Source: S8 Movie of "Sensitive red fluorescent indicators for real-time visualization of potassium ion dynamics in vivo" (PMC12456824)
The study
The authors engineer two red fluorescent potassium indicators, RGEPO1 (displayed on the outer cell surface) and RGEPO2 (in the cytoplasm), and test them in cultured cells, acute brain slices and living mice.

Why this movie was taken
It tests RGEPO2 together with a calcium sensor in the brain of an awake, head-fixed mouse given kainic acid (20 mg/kg, intraperitoneal) to induce seizures. Both sensors are expressed from viruses with a neuronal promoter (hSyn); layer 2/3 of the primary somatosensory cortex is imaged by two-photon microscopy through a cranial window. Left panel, green: GCaMP6f, brighter when calcium rises. Right panel, magenta: RGEPO2, brighter when potassium inside the cell rises. Both show the same single plane, acquired at 3 Hz, 512 × 512 pixels, about 0.5 mm across. The printed clock runs from 00:00:00 to 00:02:45 (read as h:min:s), played at 7x. Scale bar 100 µm. The time of injection relative to the clock is not stated.

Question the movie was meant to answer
Do the calcium and intracellular potassium signals change after kainic acid, and if so when, where and in which direction in each channel?

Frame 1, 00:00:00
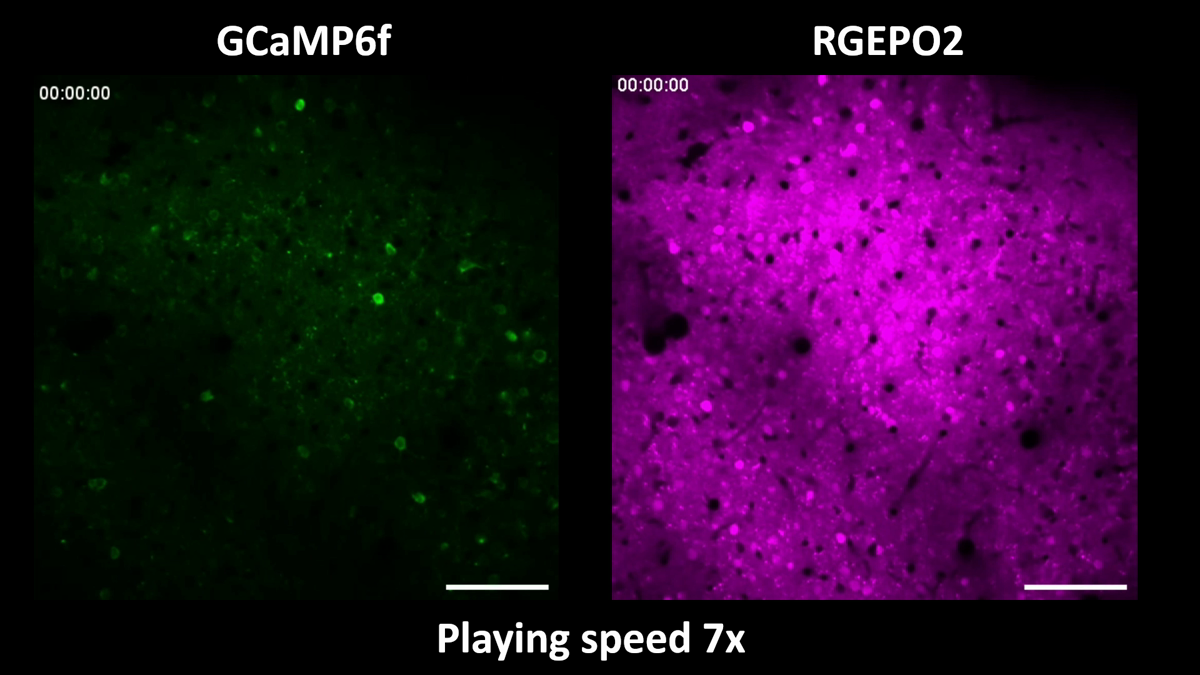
Layer 2/3 of somatosensory cortex is a sheet of mostly excitatory pyramidal neurons and fewer interneurons, embedded in a neuropil of dendrites, axons and glia and supplied by blood vessels. Its neurons normally fire sparsely. The Na⁺/K⁺-ATPase keeps potassium high inside them, and each spike lets calcium in through voltage-gated channels and a little potassium out. Kainic acid opens AMPA- and kainate-type glutamate receptors, and recurrent excitation can then build into a seizure. Intense firing should raise calcium and, if efflux outruns pumping and glial clearance, lower internal potassium, dimming RGEPO2.

At this moment the network looks quiet and unsynchronised: only scattered somata carry strong GCaMP6f signal, one much more than its neighbours, while the neuropil is faint and speckled. Many of these somata are rings because GCaMP6f is largely kept out of the nucleus. RGEPO2 fills somata and neuropil densely, consistent with potassium-rich cytoplasm, but its patchiness probably reflects expression and optics as much as potassium, so only changes over time will be informative. Vessels and unlabelled cells, probably including glia, stay dark in both channels. Because the injection time is unknown, this is a pre-seizure-like state rather than a proven drug-free baseline.

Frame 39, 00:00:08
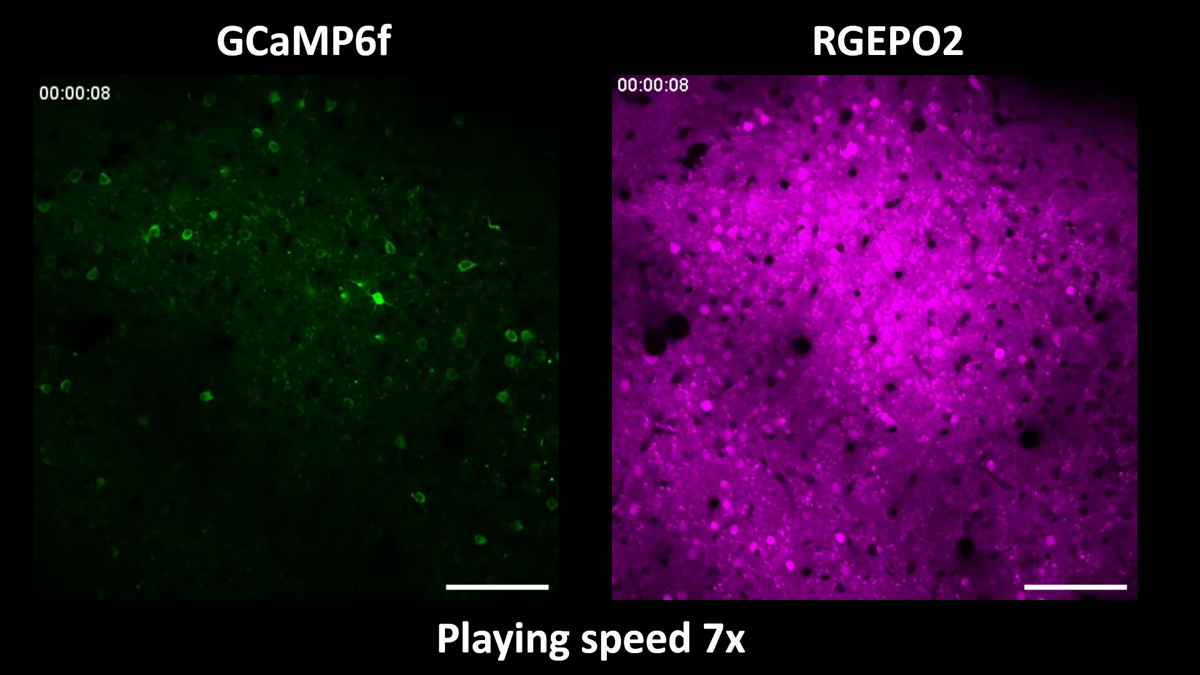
The network still behaves as a sparse, unsynchronised population, with calcium high in individual neurons and no rise spreading through the neuropil. The strongly loaded neuron near the centre keeps its high GCaMP6f signal throughout, which fits sustained firing, though a calcium-overloaded or heavily expressing cell would look similar.

Most of the apparent turnover among the other somata is probably not activity. Between about 2 and 4 s the tissue shifts slightly in depth, as brain movement in an awake mouse can cause: cell bodies and small vessel profiles are exchanged in both channels at once, then the new arrangement holds. The short processes now visible beside the central neuron may therefore be dendrites brought into the plane rather than newly active ones.

RGEPO2 looks marginally dimmer in the densest region, but the drop coincides with this shift and does not progress afterwards. It gives no evidence of potassium loss, so seizure-scale efflux is not yet apparent.

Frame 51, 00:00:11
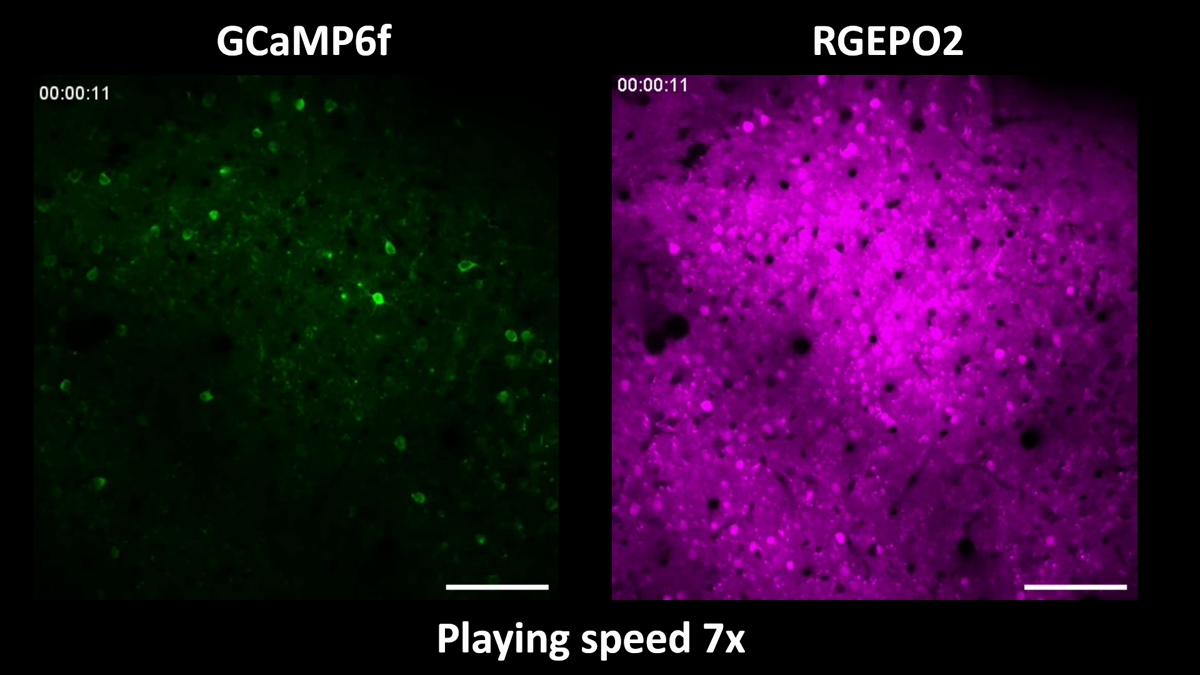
The network remains sparse and unsynchronised, with no seizure-like calcium rise. The central neuron keeps its high GCaMP6f signal while most other somata stay faint. Several neurons seem to lose or gain signal, and the fine processes beside the central cell fade. However, dark vessel-like profiles and RGEPO2-filled somata are exchanged at the same moment, near 9 s, so the brain has probably moved in depth again rather than these cells switching their firing.

RGEPO2 recovers slightly in the densest region with that same step, then shows no steady trend. A real gain in internal potassium would not be expected to arrive together with a change in which cells are in the plane. This reversal strengthens the view that the earlier dimming was movement, not efflux. A slightly hazier GCaMP6f neuropil is also within what such movement could produce, so neither ion yet shows a clear response to kainic acid.

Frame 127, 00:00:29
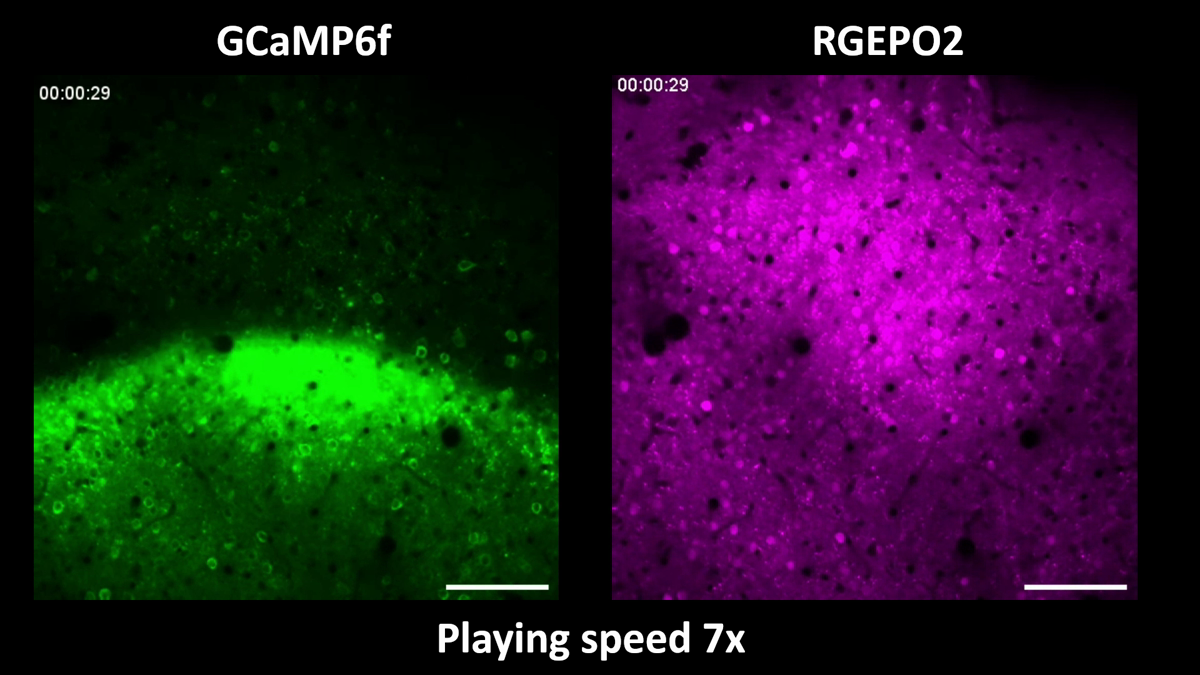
A wave of massive calcium entry is now sweeping through the layer, probably a spreading depolarization. The tissue is quiet until about 24 s. At 25 s a GCaMP6f front enters from one edge, and by 29 s its curved crest has crossed just over half the field, engaging somata and neuropil together while vessels stay dark. It covers about 270 µm in roughly 4 s, close to 4 mm/min. In awake mouse cortex, terminal spreading waves travel at about 68 µm/s and a seizure front at about 420 µm/s (PMC10809036), so this speed fits spreading depolarization. A slow ictal wavefront remains possible without electrical recording.

Calcium peaks just behind the front, then falls to a level still above its starting point. Potassium appears to leave the same neurons: the tissue invaded first has lost about a quarter of its RGEPO2 signal by 29 s, while tissue ahead of the front has changed by only 1-2%. The loss follows the calcium invasion, so it is not a general dimming. A depth jump near 24.5 s, reversed by 28-29 s, exchanges cells and probably explains the fading of the central neuron's GCaMP6f signal.

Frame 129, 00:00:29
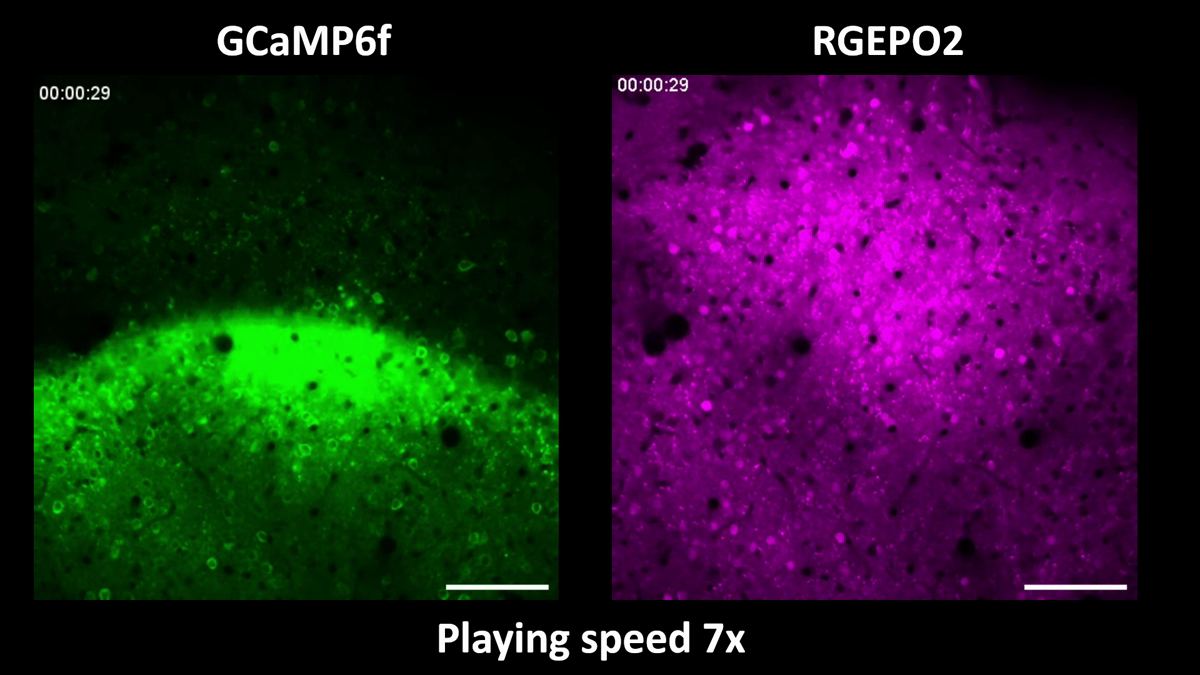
The calcium wave recruits another strip of cortex in well under a second. The GCaMP6f front advances by roughly 15-25 µm and passes a dark vessel without bending. If this is one 3 Hz imaging interval, the speed is about 3-4 mm/min, which supports the earlier estimate and a spreading depolarization.

The edge stays steep because neuropil is recruited almost all at once. A few somata and small processes just ahead of it brighten as rings or spots before the neuropil around them fills. Potassium and glutamate diffusing from depolarized tissue may be exciting these cells early, or their dendrites may already lie within the wave. Calcium well behind the front eases only slightly, so entry is much faster than clearance. The brightest block is saturated, so its true peak is hidden.

RGEPO2 has not yet fallen in the strip just recruited, but tissue invaded during the previous second dims by about 4% while tissue ahead is unchanged. Potassium loss therefore seems to trail calcium entry by a fraction of a second to a second, as expected if efflux needs time to deplete a large internal store.

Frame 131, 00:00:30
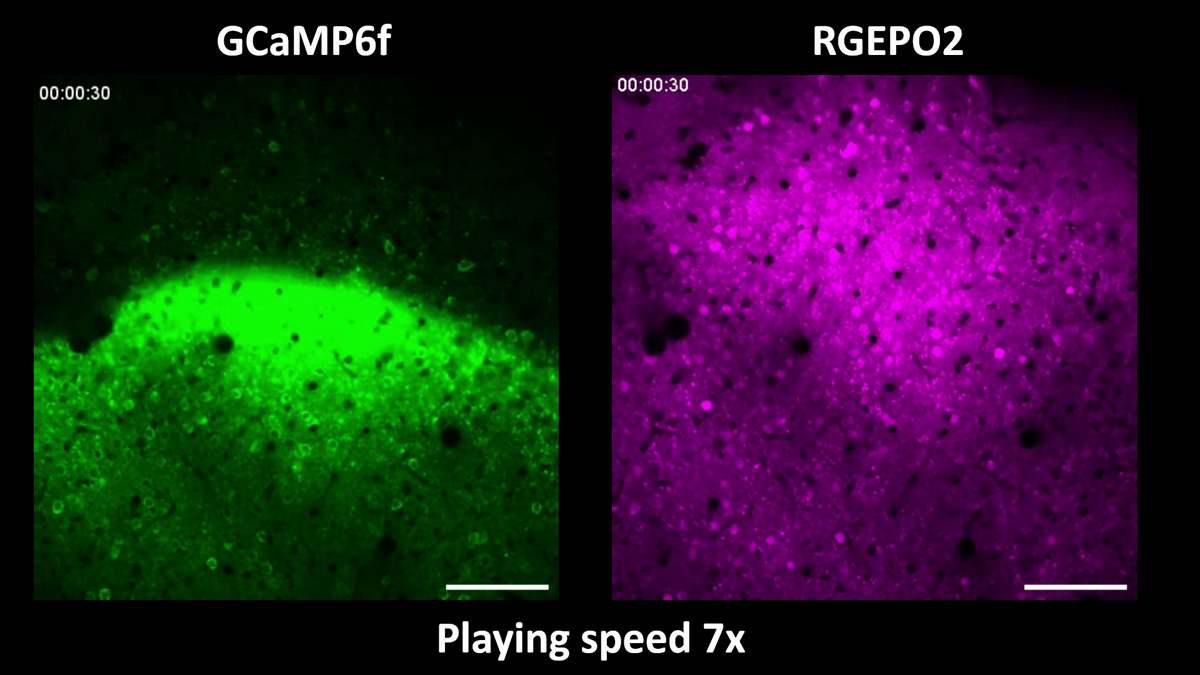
The depolarization wave keeps spreading, recruiting about 40-45 µm more cortex through its middle. At about 4 mm/min if two imaging intervals have passed, its speed is essentially unchanged, as expected when each strip of tissue triggers the next. The ring-shaped somata and processes that brightened ahead of the edge are now engulfed in GCaMP6f signal, so they were an early fringe of recruitment, not a separate active group.

The rear of the calcium band also advances. Neuropil around the vessel just passed dims enough for individual somata to stand out again, so calcium peaks briefly at each site and then partly falls through extrusion and buffering. Tissue farther back changes little.

On one flank, the front has only just reached a pair of large vessels and lags the centre, forming a notch. The vessels may locally impede it, or simply leave a gap without neurons.

RGEPO2 dims in a band that trails the calcium front: tissue invaded during the previous second loses about 8%, tissue farther back 3-5%, and tissue ahead less than 1%. Internal potassium thus seems to fall as a second wave on the heels of the calcium one.

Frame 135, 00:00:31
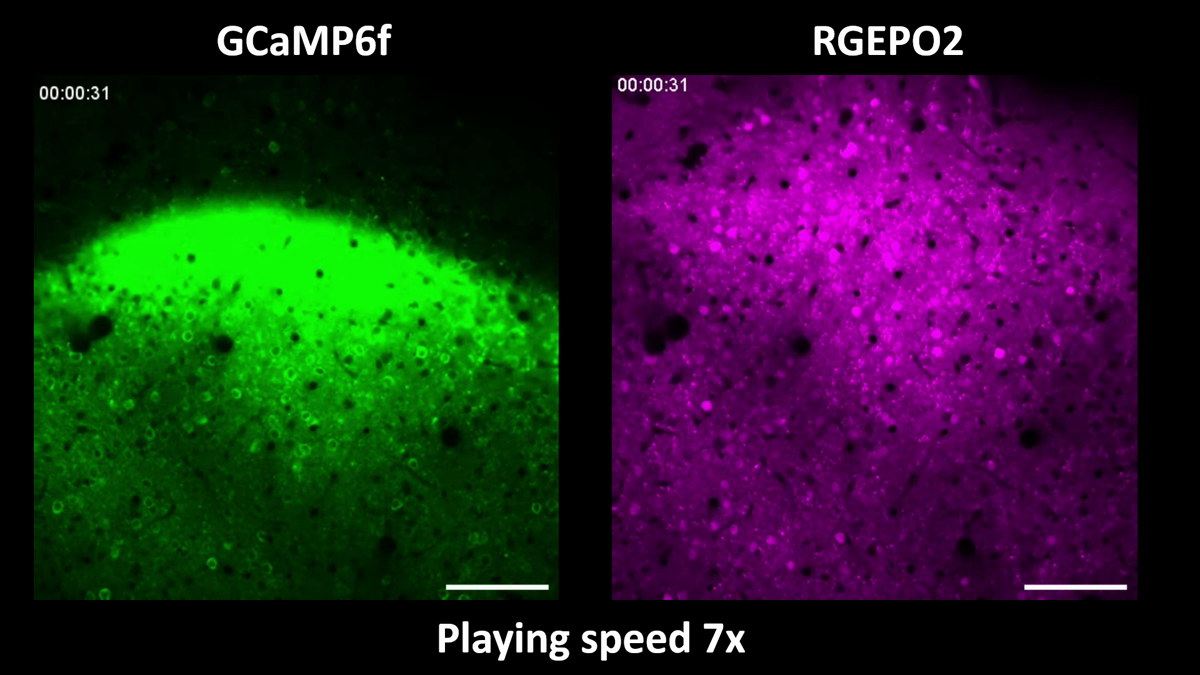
The depolarization wave keeps regenerating itself at a steady rate, recruiting another 60-65 µm through its middle. Over about 1 s that is close to 4 mm/min, still in the range known for spreading depolarization.

The lagging flank has caught up: GCaMP6f signal now lies beyond the pair of large vessels and the notch has closed into a smooth arc. The vessels therefore caused at most a local delay, as expected if potassium and glutamate diffuse around them and the tissue beyond remains excitable.

The ring-shaped neuron and small processes that lit up ahead of the edge have been engulfed, and fewer such cells now show ahead of it. Behind, the calcium peak moves on too, leaving individual somata visible as rings in dimmer neuropil. The saturated band still hides differences in peak calcium.

RGEPO2 falls by about 10% in the strip invaded just before this interval, half as much in tissue farther back, and hardly at all ahead. The fall keeps step with the calcium wave, which makes potassium efflux through the newly opened channels a likely cause. Neuronal acidification or swelling at the front could also dim the sensor.

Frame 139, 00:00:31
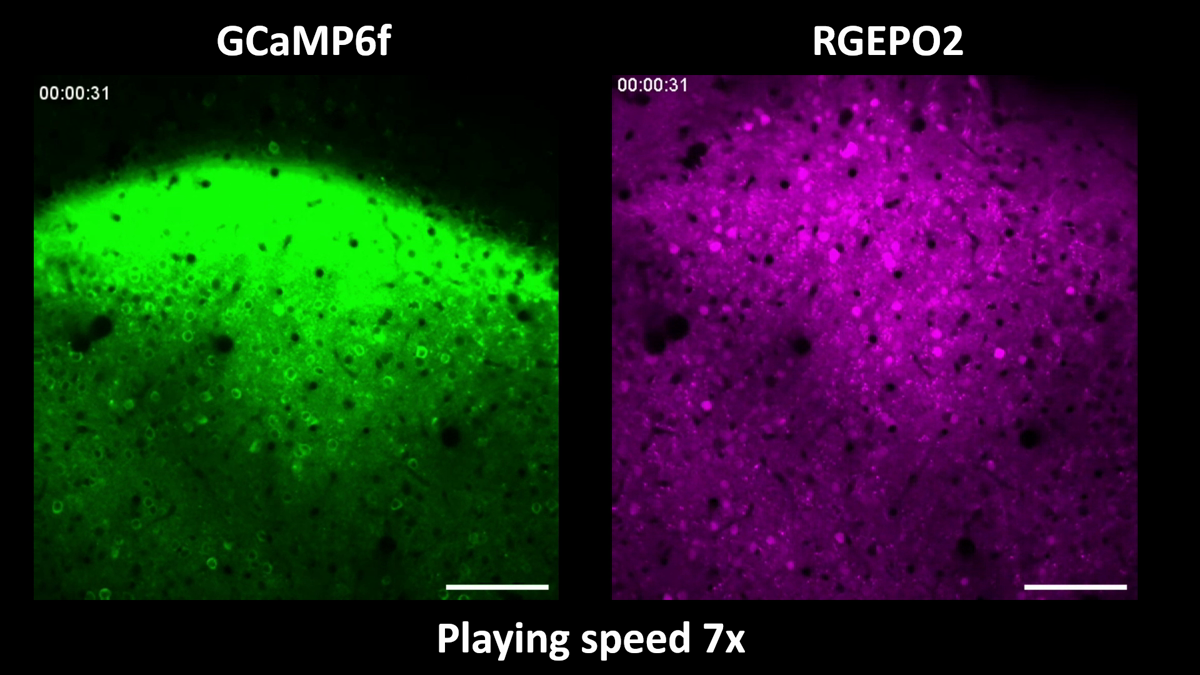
The depolarization wave continues at nearly constant speed, recruiting another 40 µm or so at its leading crest; over about 0.7 s that is 3-4 mm/min. The previously lagging flank gains slightly more, roughly 50 µm, so the front becomes a little broader and flatter. This supports only a local delay at the large vessels, with the tissue beyond them still fully excitable.

The rear of the GCaMP6f band advances nearly as fast as the front, uncovering more neurons as rings in dimming neuropil. The saturated band stays about 100 µm deep, so each site probably holds near-peak calcium for only 1.5-2 s before extrusion and buffering begin to win. A ring-shaped neuron now close to the crest has barely brightened, so it was probably already calcium-loaded rather than recruited early.

Small vessels appear as dark gaps in newly invaded tissue without shifting, which argues against movement. RGEPO2 again dims in a moving band, by about 8% in tissue invaded over the previous second, with no change ahead. Its front runs 40-45 µm, or about 0.75 s, behind the calcium front, so detectable potassium loss begins within a second of calcium entry at each site.

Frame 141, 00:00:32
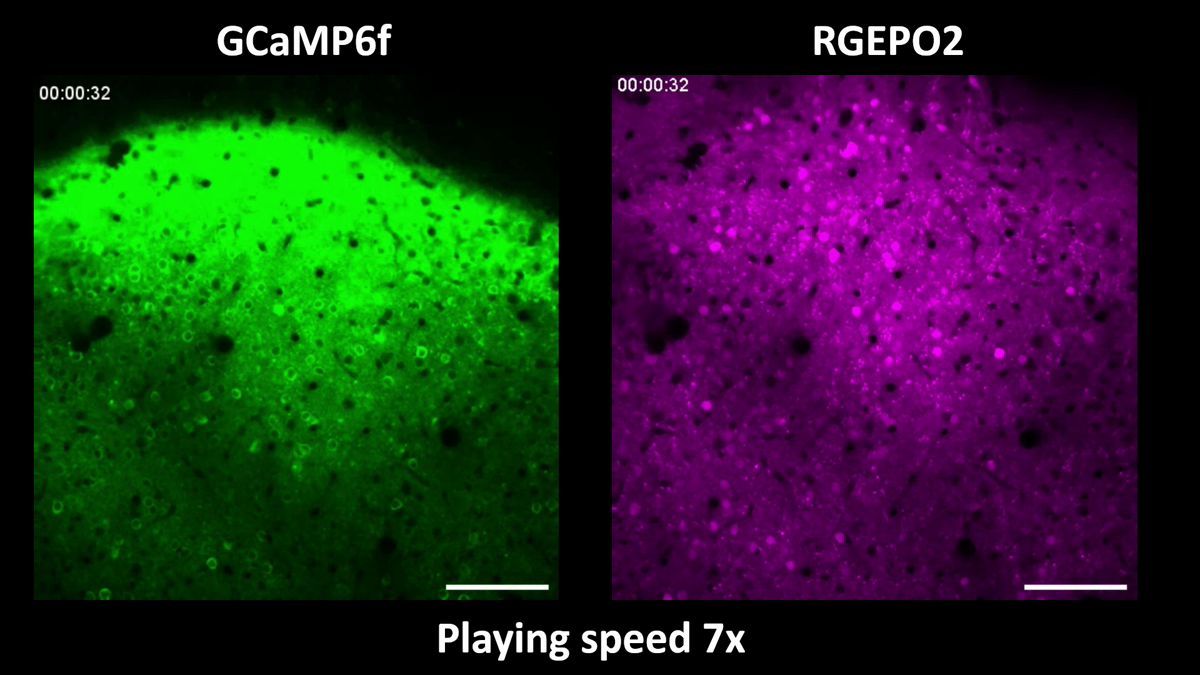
The depolarization wave keeps its pace, recruiting another 35-45 µm along most of its front, or about 3-4 mm/min if the interval is two imaging frames. Centre and flanks now advance almost equally, so the broad arc moves as one. The front has swept past a cluster of vessels near the crest, which stand out as dark gaps without bending it, again suggesting they are no lasting barrier.

The ring-shaped neuron at the crest is now engulfed, so its own calcium response can no longer be separated from the neuropil's.

The rear of the band moves about 30 µm, exposing more ring-shaped somata as calcium falls. One patch stays brighter than its surroundings; it lies within the region densest in RGEPO2, so strong viral expression may explain it better than slower calcium clearance.

RGEPO2 drops by about 8% in the strip invaded over the previous second, while the strip still ahead is unchanged. Neurons at each site thus seem to lose potassium fastest just as calcium is near its peak.

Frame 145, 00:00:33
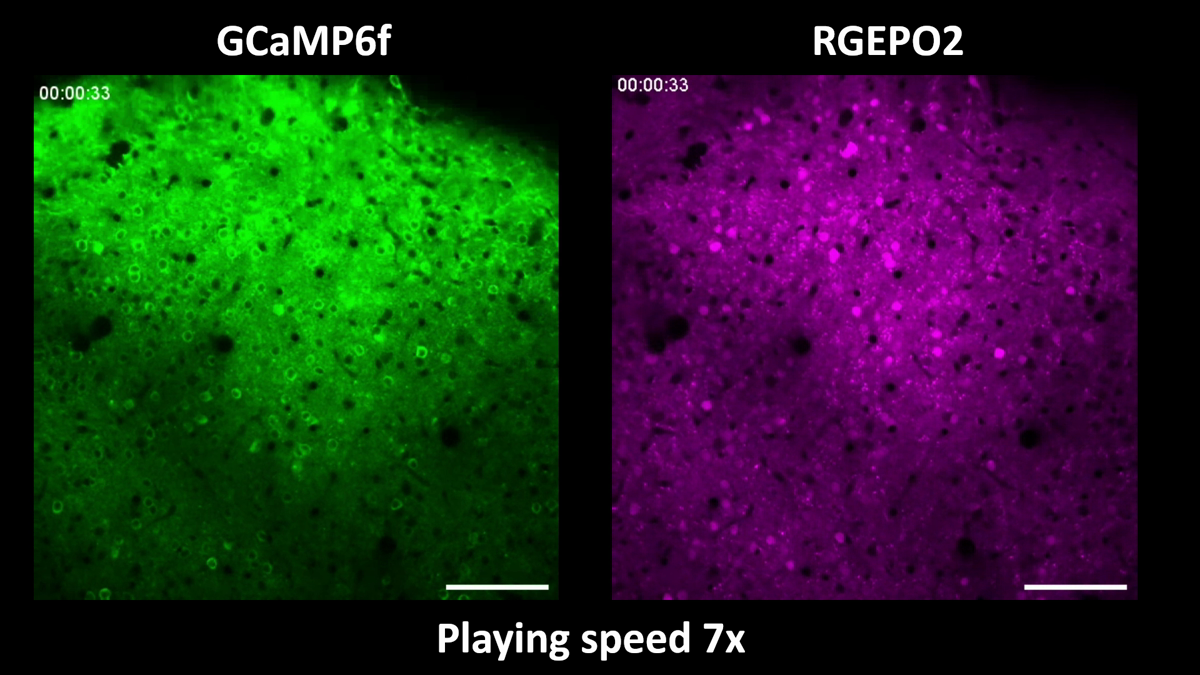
The depolarization wave has carried its crest out of the field, and calcium behind it is now falling over a broad area. On the trailing flank the front recruits another 50-55 µm, or 3-4 mm/min if about 1 s has passed, so only one corner remains uninvaded. A neuron and its process stand out at that edge.

The saturated GCaMP6f band breaks up across most of its depth, exposing dozens of ring-shaped somata with nuclei still dark. Vessels stay in place and tissue farther back keeps most of its brightness, so movement or a global gain change is unlikely. Extrusion, buffering and closing calcium channels probably now outweigh entry. Tissue near the crest left saturation within about 1 s, so the 1.5-2 s plateau does not hold everywhere; weaker sensor expression near this edge could shorten its apparent peak.

RGEPO2 goes the other way from a recovery: it falls 8-10% in the newest tissue and keeps falling more slowly behind. Compared with its level before the wave, it is down by about a third where the wave entered and about 14% where it is leaving. Calcium is already retreating from its peak while potassium is still being lost, so the two gradients do not recover together.

